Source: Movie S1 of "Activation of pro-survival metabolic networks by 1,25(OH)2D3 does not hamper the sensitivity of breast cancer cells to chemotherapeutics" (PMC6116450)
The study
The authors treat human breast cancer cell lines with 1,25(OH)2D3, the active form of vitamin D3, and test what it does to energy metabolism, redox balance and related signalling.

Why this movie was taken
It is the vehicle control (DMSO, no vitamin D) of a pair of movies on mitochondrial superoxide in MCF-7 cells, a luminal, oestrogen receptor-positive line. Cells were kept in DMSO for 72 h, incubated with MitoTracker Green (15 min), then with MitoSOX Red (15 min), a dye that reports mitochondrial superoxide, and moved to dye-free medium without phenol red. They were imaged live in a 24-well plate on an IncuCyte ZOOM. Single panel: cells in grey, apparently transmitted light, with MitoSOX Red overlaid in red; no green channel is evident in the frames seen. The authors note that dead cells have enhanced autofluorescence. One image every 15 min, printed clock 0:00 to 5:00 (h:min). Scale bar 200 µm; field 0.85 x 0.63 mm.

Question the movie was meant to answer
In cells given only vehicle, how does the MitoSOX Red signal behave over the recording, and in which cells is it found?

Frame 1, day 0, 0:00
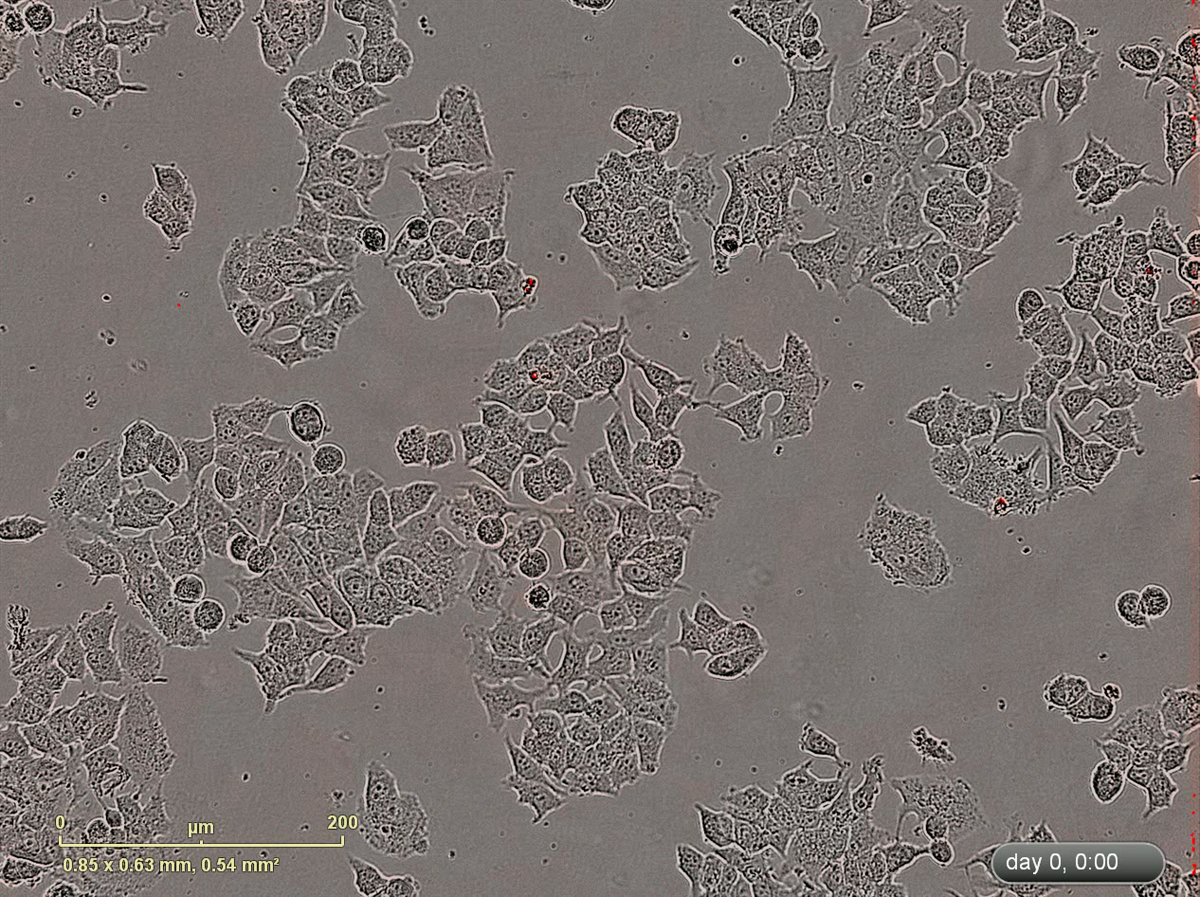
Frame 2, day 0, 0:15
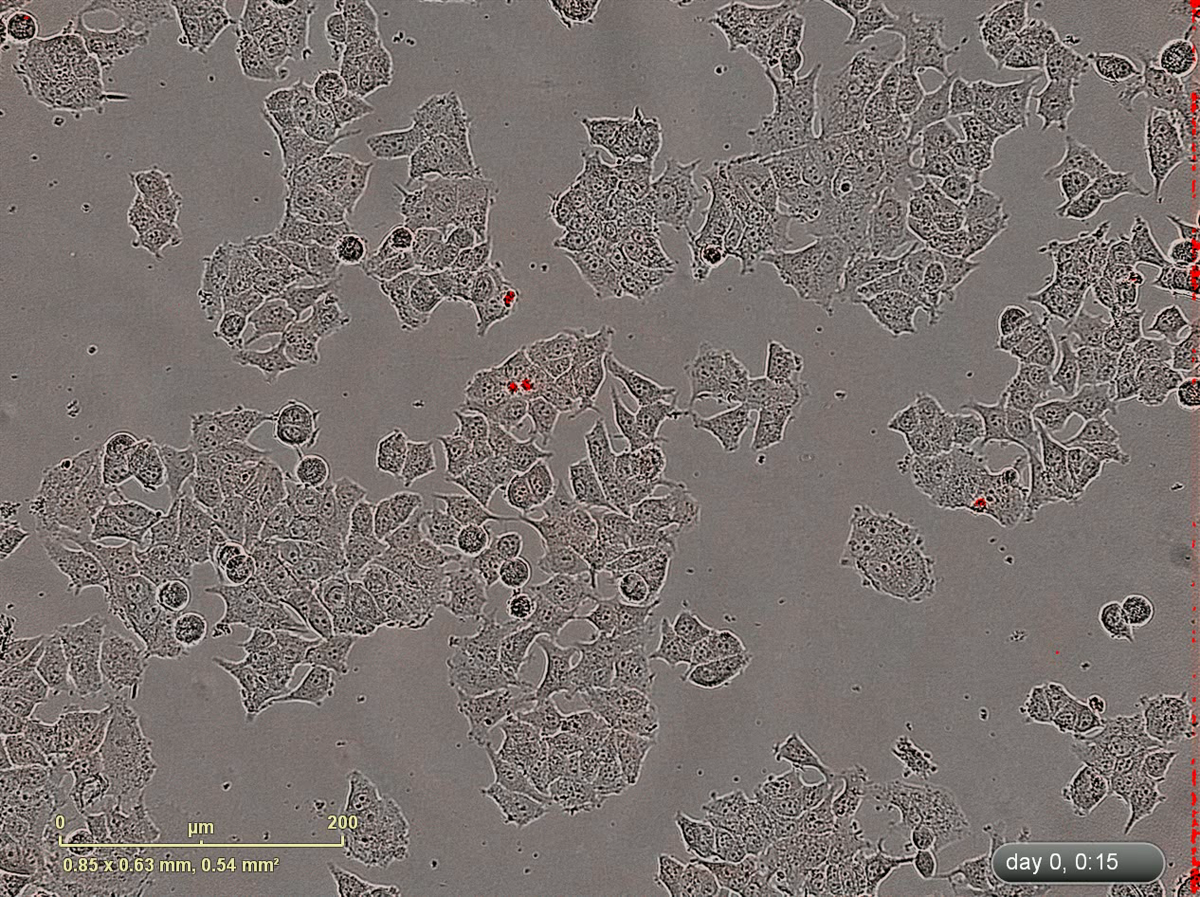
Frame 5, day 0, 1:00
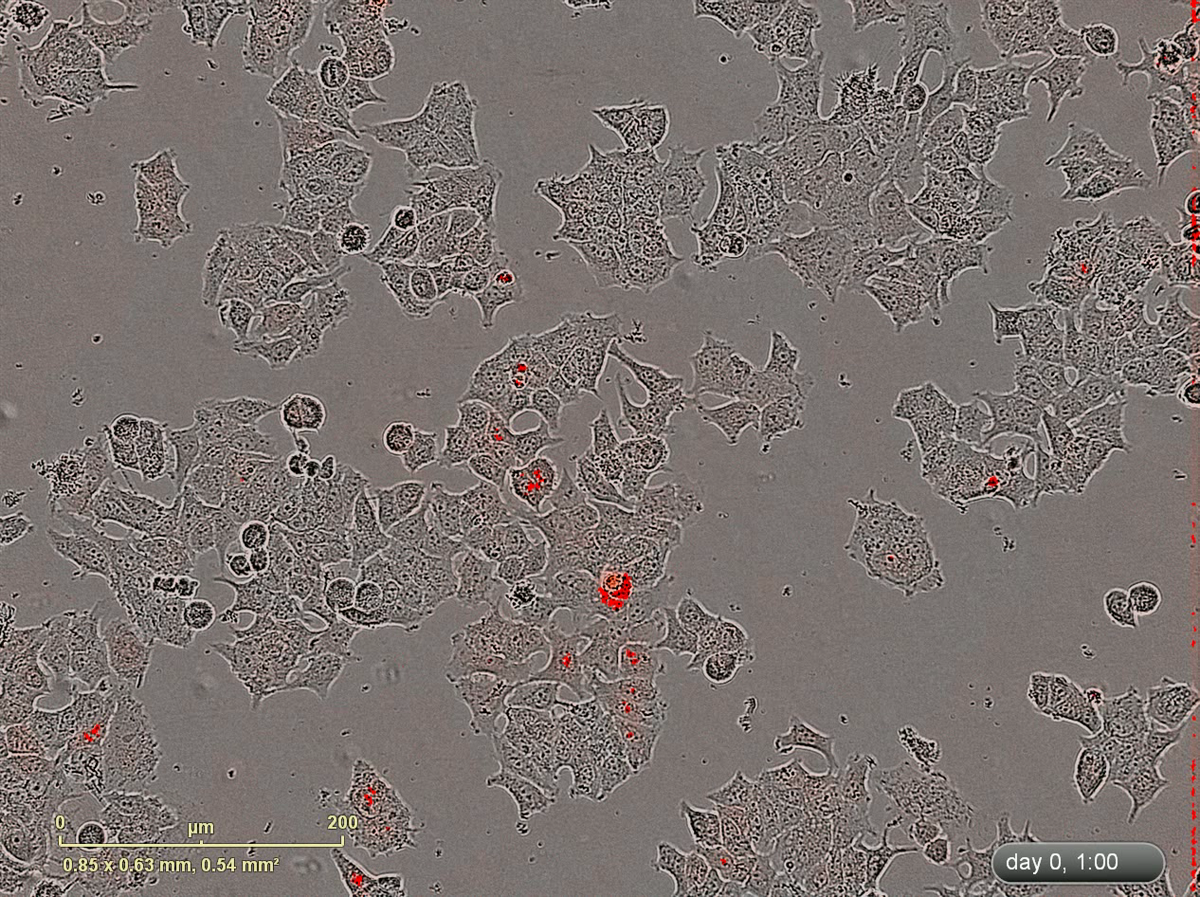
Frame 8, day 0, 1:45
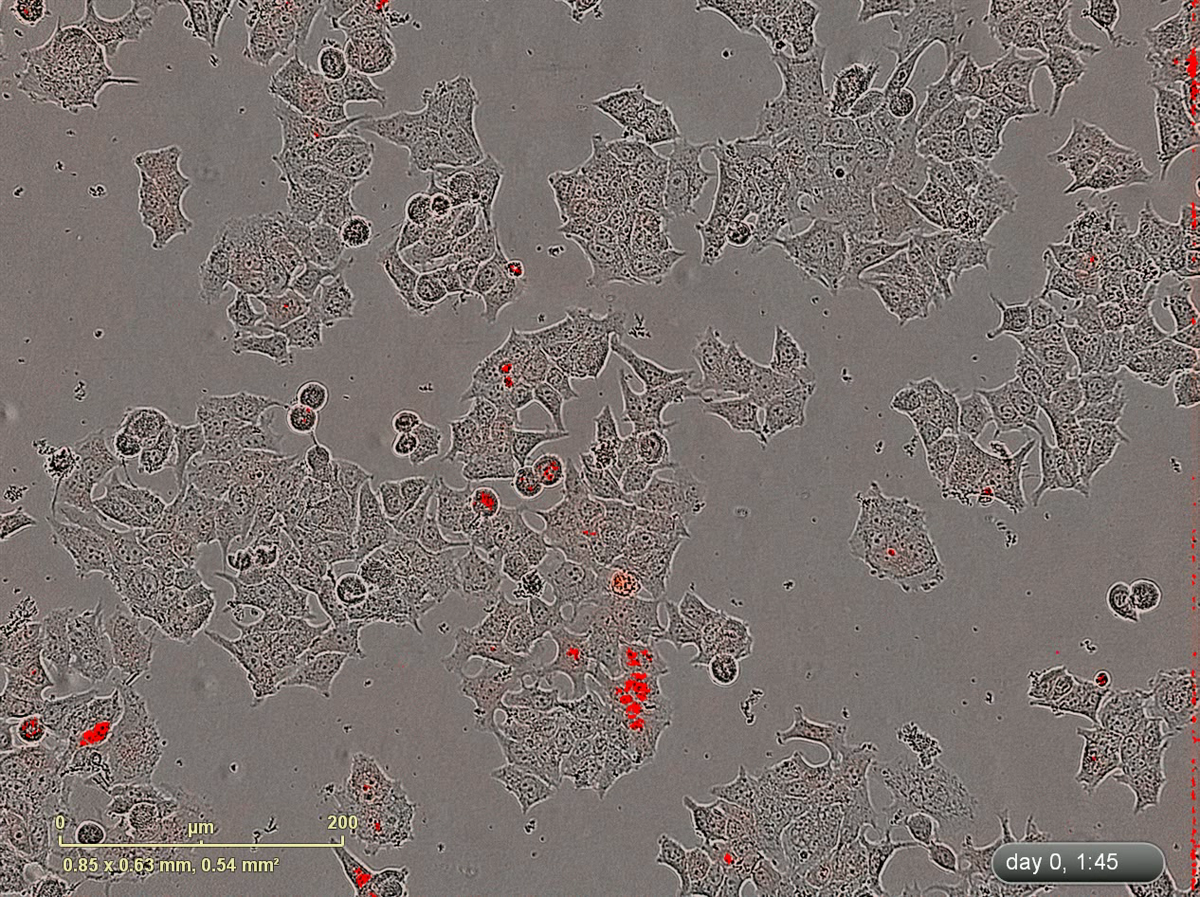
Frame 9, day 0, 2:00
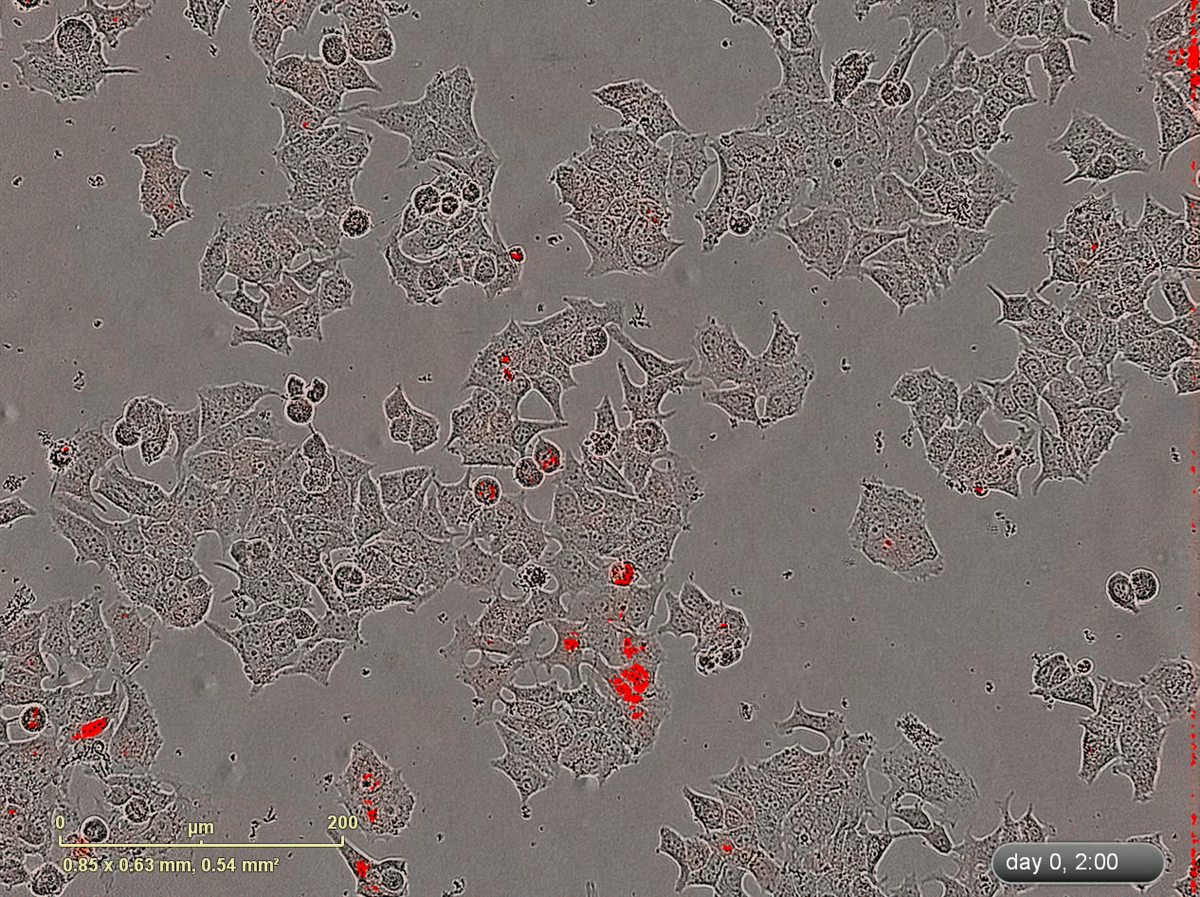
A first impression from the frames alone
Joint rounding of two touching cells, after which one cleaves promptly and the other stays round for hours, seen in two separate pairs. Seen: the labelled pair draws into one oval by frame 6, is cleft by frame 7 and forms two spheres by frame 8. One partner cleaves by frame 11; the other is still undivided at frame 21. The left-arm body is one large round profile until frame 5, is cleft in frame 6 and forms two spheres in frame 7. One of these cleaves by frame 9, the other only by frame 21. The notes treat each delay separately, but the repeated pattern is the unusual part. Inference: sister or coupled neighbours may enter mitosis together and then differ in spindle checkpoint duration. Alternatively, the first 'cleavage' was a true division and the second event is blebbing or abnormal early re-division. Because the delayed partner is bright in one pair and nearly dark in the other, MitoSOX signal does not explain the delay.

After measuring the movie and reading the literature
Touching cells can round together, divide apart
In three touching pairs of cultured breast cancer cells, both cells rounded up within half an hour of each other, but one split within an hour while the other took about two and a half to nearly four hours or had not split when the film ended.

What cannot be tested comes first. The films have no chromatin marker, no record of earlier divisions and no unlit or dye-free control. Sisterhood, mitotic stage and the cause of any delay are therefore inferences.

The reader described two touching pairs that round together and divide apart. The left-arm pair holds. Its 'single body' is already two bounded cells. They become two spheres at frames 6-7; one cleaves at 9, the other stays round until it cleaves at 21, about 225 minutes after rounding. An early re-division is very unlikely here.

The central red pair is only half confirmed. Joint rounding and the lower cell's cleavage at frame 11 are seen. The upper cell is not detected as a ring at 11-14, but its local halo is ordinary at 11-12 and low only at 13-14, where a daughter overlaps it. It may have stayed in mitosis, left it, or been stressed.

The pattern recurs but is not the rule. Of six scorable pairs over both movies, without the doubtful one, three cleave at least six frames apart: the left-arm pair, another in this movie (cleaving at 7 and 14) and one in the vitamin D movie (11, and not by 21). Three cleave within three frames of each other. Without the pair that prompted the search, it is 2 of 5.

The tests do not make this special. Of 26 complete intervals, 24 last 30-90 minutes, and the two longer ones are in such pairs. Yet incomplete long roundings also occur outside them, and long cells are not significantly commoner in pairs (3 of 8 against 3 of 21, P = 0.30). For the 2 of 5, P is 0.07 against unpaired cells and 0.27 against all cells. Joint rounding of neighbours exceeds chance within two frames (P = 0.004 without the prompting pairs) but not within one (P = 0.47), and my unblinded scoring probably favoured such pairs.

The ordinary account fits: sisters have correlated cycle times (PMC6299096), while mitotic duration is little tied to cycle length (PMC5077699), although that paper reports a narrower spread. Light can lengthen mitosis (PMC10620154). Two delayed cells are nearly dark, so bright MitoSOX is not required, but the overlay is thresholded and flickers.

The source paper reports only population MitoSOX signal; its supplements are unrelated. What remains is a small, descriptive set of examples, worth a chromatin-reporter lineage experiment but not a claim of coupled delay.

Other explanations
1. First 'cleavage' was the real division and the second an early re-division or blebbing: below 5% for B, C and D. Two bounded cells exist before rounding, spheres in B are full-sized (ring radius mostly 13.5-15 px against 10.5-12 for its daughters). No chromatin marker.
2. Pair A's bright upper cell left mitosis, or is a stressed cell that re-rounded: about 45% for that cell. For: no ring at 11-14, low halo at 13-14, later red crescent round a clear zone. Against: halo at 11-12 is ordinary and a daughter overlaps it.
3. Light or dye stress lengthening some mitoses: about 45% as contributor; PMC10620154 shows light can do this. Against as sole cause: partners shared the same exposure and most cells took 30-90 min.
4. Systematic delay of one partner (unequal inheritance or coupling): about 7%; 3 of 6 pairs lack it.
5. Joint rounding is coincidence plus selective scoring: about 20%, given the null result at 1 frame.
MitoSOX: two delayed cells are nearly dark (C-left 0 red px in all frames; B-lower 0-32 px at frames 7-11), so brightness is not needed for delay. D-right carries a little (0-44 px). The overlay is thresholded and flickers, so a contribution is not excluded.

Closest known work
Nearest opened: PMC6299096 (passages). Sister inter-mitotic times correlate (rho 0.73, 80 pairs) in a colon cancer line, and shared fate is not due to proximity. Same: sisters reach division together. Differs: not time within mitosis, not MCF-7.
PMC5077699 (passages): mitosis in MCF10A, RPE and HeLa is short, constant and little correlated with cycle length (r = 0.30). Same: entry and duration can be separate. Differs and counts against: it reports a narrower spread than here; no sister pairs in the passages read.
PMC10620154 (passages): strong light prolongs mitosis in RPE1 (28.8 min, restored to 19.8 min by ascorbic acid). Far smaller delays; no pairs.
PMC7847029 (passages): drug-arrested mitotic MCF-7 cells; no spontaneous pair timing.
Not opened, abstracts only: PMC6303304 (sister correlations), PMC3006339 (variable fate in mitotic arrest).
Left as new: only a few examples of unequal division timing in jointly rounding MCF-7 neighbours; a limited search found no direct report.

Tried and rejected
First ring detector returned nothing; replaced in a check. The halo tracker lost B-lower after frame 11 and D's early frames, so it does not support those cells. A check's pair-discordance P values (0.03 and 0.008) are withdrawn: they included the prompting pairs, and one included doubtful pair A. The a check joint-rounding P (0.00005) is replaced by the sensitivity tests; with a 100 px radius nothing is significant (P = 0.08-0.29). Not joint pairs: main track 0 with a flat neighbour; treated tracks 1/14, rounding at or before 1 and at 5. Pairs F and G have unknown onset and were first left out; they are now counted because they weaken the claim. Blind rescoring was not possible.

